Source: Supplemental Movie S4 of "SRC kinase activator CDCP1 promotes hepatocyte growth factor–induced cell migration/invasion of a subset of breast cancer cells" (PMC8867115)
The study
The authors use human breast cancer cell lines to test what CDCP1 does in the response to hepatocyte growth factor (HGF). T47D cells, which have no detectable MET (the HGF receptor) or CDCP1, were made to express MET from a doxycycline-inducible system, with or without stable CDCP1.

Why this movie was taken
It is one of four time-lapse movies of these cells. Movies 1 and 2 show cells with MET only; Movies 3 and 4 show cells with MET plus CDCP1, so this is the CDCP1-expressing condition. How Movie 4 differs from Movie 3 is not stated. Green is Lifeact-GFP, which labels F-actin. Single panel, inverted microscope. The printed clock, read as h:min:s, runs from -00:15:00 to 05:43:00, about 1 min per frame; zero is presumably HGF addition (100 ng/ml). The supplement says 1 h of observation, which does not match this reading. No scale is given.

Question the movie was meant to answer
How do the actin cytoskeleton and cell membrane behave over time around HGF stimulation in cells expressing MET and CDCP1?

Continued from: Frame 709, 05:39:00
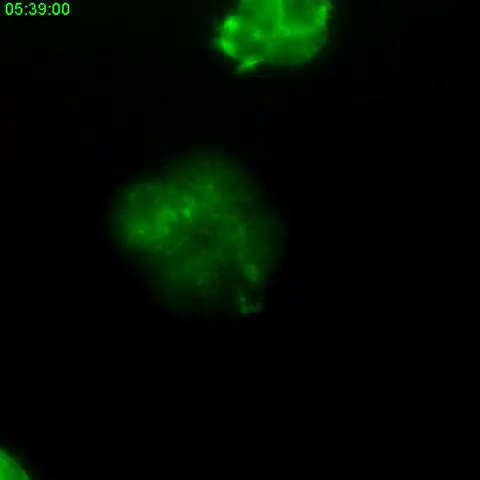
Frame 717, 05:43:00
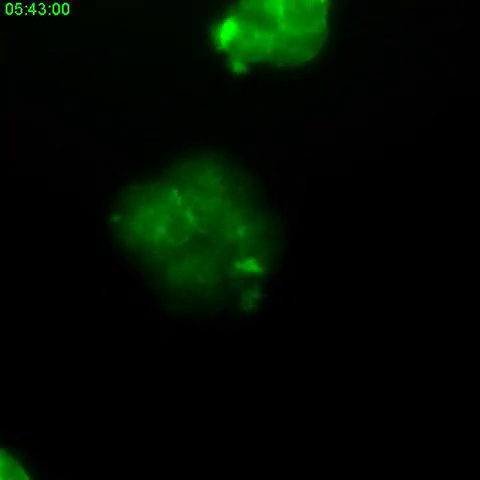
These cells, too, are actively ruffling: the second field now shows dynamics, with actin condensing at a few edge sites while the islands hold their outlines. In the central island, Lifeact's angular end ruffle softens into a fuzzy patch by 341 minutes. Just inward, a faint focus becomes a thick clump at 340-341, then a flat wedge by 343, perhaps a ruffle folding back or a new one assembling. A small spot also appears on the opposite margin. Inside, a focus with a thin curved tail lasts from 341 to 343, perhaps a cell boundary or cortical bundle.

The neighbour gathers separate edge foci into one dense knob, and its short protrusion sharpens to a point by 341, then rounds up by 343.

This resembles the followed island's cycle, probably Rac-Arp2/3 assembly without durable adhesion. At the movie's end, the visible islands remain clustered. Sustained local ruffling without scattering is the supported conclusion. The two MET-only islands of Movies 1 and 2 also ruffle, but start at about 4-5 minutes instead of 1-2, so CDCP1 is not needed for ruffling and may hasten it.

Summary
T47D cells carrying MET and CDCP1 form a compact island whose cortical F-actin switches from quiet turnover to vigorous ruffling. In other cells, HGF-bound MET recruits GAB1 and drives Arp2/3 and Rac (PMC11507850), and CDCP1 brings SRC to MET complexes in lipid rafts (PMC7893822); none of these is measured here. Before zero, Lifeact shows only small, short-lived edge bundles on a stable outline. Within 1-2 minutes of presumed HGF addition, curled ruffles appear, and by 6 minutes they have condensed into thick clumps. Individual structures last minutes, but ruffling continues to the end: fine actin contrast at the edge is about 2.5 times its resting value at 5-15 minutes and still about twice it after 300. By 53 minutes activity is concentrated at the tip and flank; later it reaches more of the edge and shifts between sites. The tip pushes out lobes at about 155, 180, 199, 213 and 223 minutes that withdraw, then one by 283 that is still out at 338, though its front shifts sideways. From 337 minutes the field alternates with that of Movie 3, whose cells also ruffle. No visible island scatters or forms a broad lamellipodium.

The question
The movie shows clearly that actin changes from weak cortical turnover (-15 to -1 minutes) to strong ruffling (1-11 minutes), which persists in cycles of assembly, folding and withdrawal (for example 72-103, 155-163 and 208-231 minutes). The cell edge, inferred from Lifeact because membrane is unlabelled, protrudes locally without spreading the island.

The other movies help with CDCP1. Both CDCP1 islands exceed their resting actin contrast within 1-2 minutes; both MET-only islands (Movies 1 and 2) do so at 4-5 minutes. Peak responses are similar. Between 60 and 200 minutes edge contrast is about 1.7-2.3 times rest with CDCP1 and 1.3-1.4 times without. From about 100 to 200 minutes the actin pattern also renews faster with CDCP1: its correlation after one minute is about 0.5, against about 0.75. This suggests that CDCP1 speeds the onset and sustains turnover, but is not required for ruffling. Only two islands per condition are shown, and each pair shares nearly the same stage jumps, so each is probably one experiment. Refocusing and medium addition coincide with zero, and no vehicle control is shown. The frames at 337, 339 and 340-343 minutes do not continue the followed island's history.

Times follow the printed clock. Movies 1 and 2 end 360 images after zero, so the supplement's 1 h would mean about 10 s per image and every duration six times shorter; the order of events would not change.

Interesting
1. Ruffling sites outlast their actin. The tip and flank rebuild ruffles for long periods while each structure lasts minutes, suggesting a local memory, perhaps retained active MET, SRC or Rac. I am fairly sure of the recurrence, not the cause. Image a Rac or SRC biosensor with Lifeact, and add a MET inhibitor at one hour, with and without CDCP1.

2. Protrusion rarely becomes advance. Five tip lobes withdraw within minutes and only the last is held, perhaps because adhesions are weak or cell-cell tension is high. I am confident of the withdrawal and unsure of the mechanism. Image paxillin and E-cadherin, vary matrix coating, and inhibit ROCK or myosin.

3. Star-like actin masses form inside the island and disperse: one near 15 minutes over several minutes, another at 66 that is absent a minute before and a minute after. They could be collapsing dorsal ruffles, sites of macropinocytosis or contractile foci. Confidence is low because of blur. Use confocal z-stacks with fluorescent dextran uptake and labelled myosin II, comparing cells with and without CDCP1.

